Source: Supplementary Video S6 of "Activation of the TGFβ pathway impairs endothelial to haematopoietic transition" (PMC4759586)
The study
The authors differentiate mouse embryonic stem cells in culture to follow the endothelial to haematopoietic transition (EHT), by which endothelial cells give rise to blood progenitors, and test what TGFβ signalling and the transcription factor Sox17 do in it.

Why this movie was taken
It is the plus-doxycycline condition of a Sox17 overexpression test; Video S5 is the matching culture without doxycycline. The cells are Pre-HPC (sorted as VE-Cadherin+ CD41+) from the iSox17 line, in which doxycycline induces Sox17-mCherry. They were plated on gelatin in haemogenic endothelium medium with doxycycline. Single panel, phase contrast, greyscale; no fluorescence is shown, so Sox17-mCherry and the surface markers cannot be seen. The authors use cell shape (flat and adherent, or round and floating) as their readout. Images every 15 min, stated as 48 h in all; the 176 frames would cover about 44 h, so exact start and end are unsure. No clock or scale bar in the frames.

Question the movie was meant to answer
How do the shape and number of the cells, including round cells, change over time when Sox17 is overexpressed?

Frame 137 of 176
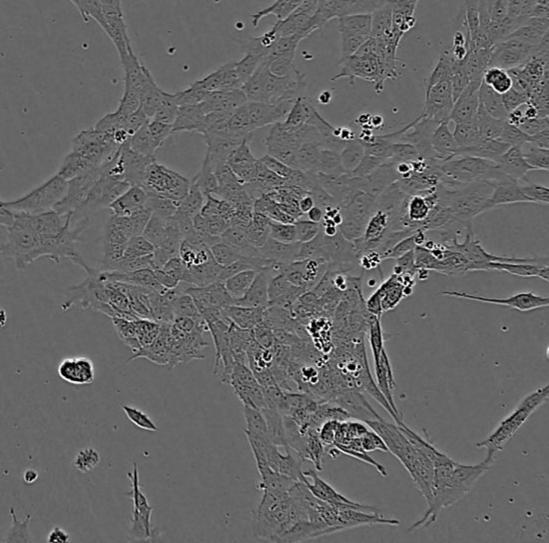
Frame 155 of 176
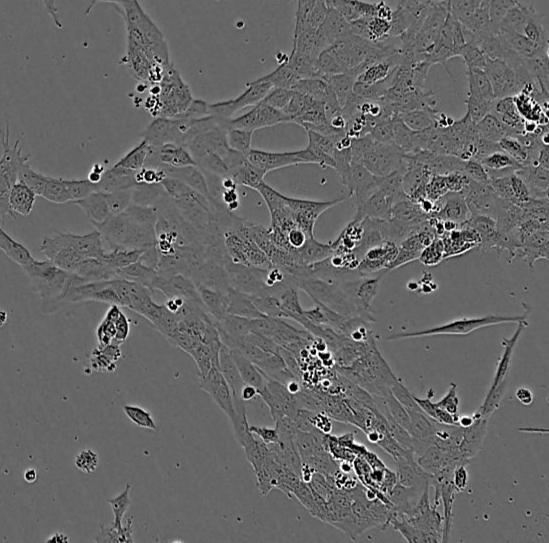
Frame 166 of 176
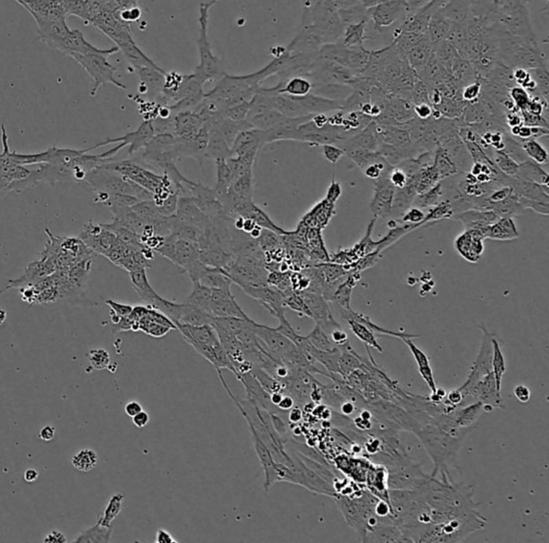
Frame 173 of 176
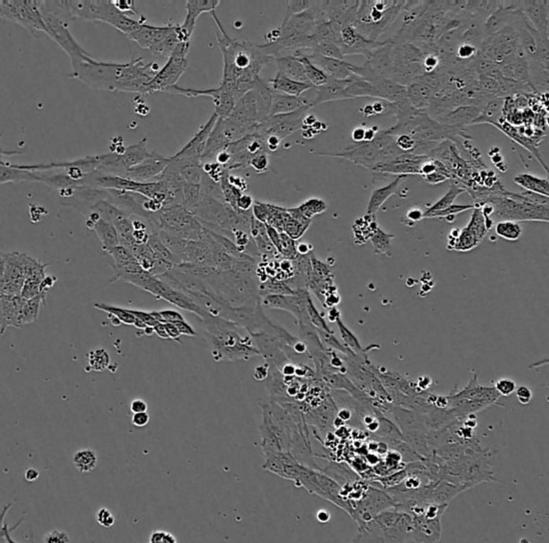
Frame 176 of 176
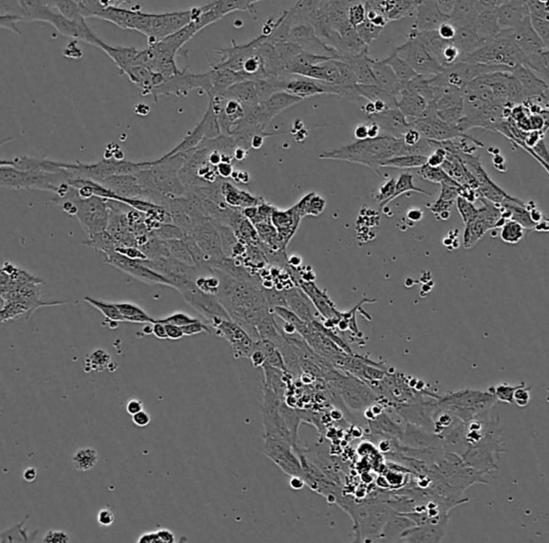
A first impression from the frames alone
A late wave of smooth round cells appears despite continued doxycycline. Bright round bodies fall to about 7 or 8 (rough counts in the notes) while the layer is most cohesive, then rise to about 33 by the end. Some are fragments, but others are smooth, single and bright and lie away from the knobbly clusters. A simple permanent block of EHT does not predict a rise from a flat layer. Possible explanations: cells that silence or never express the transgene, a delay rather than a block, nutrient- or tension-driven detachment, or early apoptosis. Delay and block would mean different things for how Sox17 acts.

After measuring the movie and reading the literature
Late round bodies are mostly small, not blood-cell sized
When Sox17 is forced on, the count of bright round bodies falls and then rises late, as the authors' own supplementary graph already shows; in this one field most late bodies are smaller than normal new blood cells, some look like dying cells, and a few smooth ones could still be late blood-type cells.

Two things cannot be tested here: there is no death or blood marker, and births could not be tracked in the crowded no-dox movie. What follows on cell fate is inference from shape, in one field of one culture.

The late rise is real. Cell-sized round bodies in S6 fall from 11.6 per frame (0-3 h) to 1.5 (32-37 h), then reach 5.7 (41-44 h); small ones climb from 6.3 to 54.4. Drift and brightness do not explain it. 'Smooth round cells' fits only a minority. Of the late detections of 30-200 px, 196 of 264 are below 60 px, against 83 of 668 without dox; the bodies are narrower and denser.

I checked by eye all 28 such detections in the last frame. Six are flat cells or heaps. Of the other 22, ten look like dying cells: dense balls with fragments, lobed bodies, or grainy cells collapsing within one or two frames (also). Six are smooth and six cannot be called. So dying cells are a large share, but a majority is not shown. The cell-sized late bodies also match control round cells in core and halo and have fragments nearby only at chance. No-dox gains small bodies as well, so I make no claim that Sox17 causes death.

True late rounding remains open for a few. An isolated spindle cell rounds at frame 161, divides at 162 and its daughters stay round for about 3.5 h. The paper's cytometry shows a VE-Cad-CD41+ minority with dox. But no-dox has about 132 cell-sized bodies per frame against 5.2, and 4 of the 12 cell-sized detections in frame 176 are false. One late rounding is a division that respreads. Silencing of the transgene cannot be seen in phase contrast.

The source paper already plots the event. Fig. S9C, a mean of 7 areas, shows the dox curve falling to about 40 near 18-20 h and rising to about 93 by 39 h, against about 300 without dox; the text speaks only of a block. One might say that dying cells inflate that rise. Fig. 3B argues against: the TGFβ2 curve does not rise although small bodies accumulate in S3, so the authors' pipeline may ignore them.

SOX17 blocking blood fate (PMC4519987) and SOX17 induction raising apoptosis in human haemogenic endothelium (PMC7988717) are known. What remains is a modest caution: late round bodies under dox are mixed, so neither delay nor death can be read from the count alone.

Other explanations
1. Delayed or leaky EHT for some bodies: about 0.5 for at least a few, 0.2 as main cause. For: 6 of 22 smooth (two are sisters of one division); a spindle cell, unchanged to frame 160, rounds at 161, divides at 162 and both daughters stay round to 176, about 3.5 h; VE-Cad-CD41+ cells are 26% with dox in the plot shown; cell-sized count climbs from 1.5 to 5.7. Against: about 132 cell-sized per frame in no-dox against 5.2; 4 of 12 such detections in frame 176 are false; Spi1 and Itgam low with dox. Runx1, Itga2b and Mpo do not differ significantly, which leaves this rival open.
2. Mitosis then respreading: seen once (frames 166-167); 0.05 as main cause.
3. Cells without or silencing the transgene: mCherry is mainly one shifted peak with a low tail, so few at the start; later silencing untested.
4. Entry from outside or drift across the field: #11 and #14 (smooth) arrive in the crop already round, so their origin is unknown; not the cause for bodies seen to form in the field.
5. Tension or nutrient detachment: holes open in the sheet at that time; cannot be separated from death.
6. Imaging artefact: excluded as main cause.

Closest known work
Nearest: PMC4759586 (opened): same culture; S9C plots the fall and rise. Left over: size and form of the late bodies in one field.
PMC7988717 (opened at passages): dox-induced SOX17 in human ES-derived haemogenic endothelium raised apoptosis (annexin V) along with proliferation. Same gene and a death effect; differs in species, stage and no movie. It likens this to Serrano 2010, not opened.
PMC4519987 (opened at passages): SOX17 overexpression in AGM endothelium lowers RUNX1 and GATA2 and blood fate. Same block; no late rebound in the passages read.
PMC11593047 (opened at passages): SoxF review; Sox17 represses Runx1 and Gata2; no late wave in the passages read.
PMC10408172, PMC13104338 (abstracts only): Sox17 maintains clusters from IAHC cells, a different starting cell.

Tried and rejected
Claim that most late bodies are dying: narrowed after the count gave 10 of 22. Claim that S9C is inflated by debris: lowered after Fig. 3B. Fragment proximity: 44% of S6 late bodies against 31% in S5, but at chance for cell-sized bodies, so not discriminating. First core-darkness run gave NaN, repeated in a check. Automated back-links fail or jump for many bodies (red frames; e.g. #5 inherits the history of #4). Detector undercounts touching cells in no-dox and makes false calls on flat cells in S6 (6 of 28). S1 has softer contrast, so used for trend only.

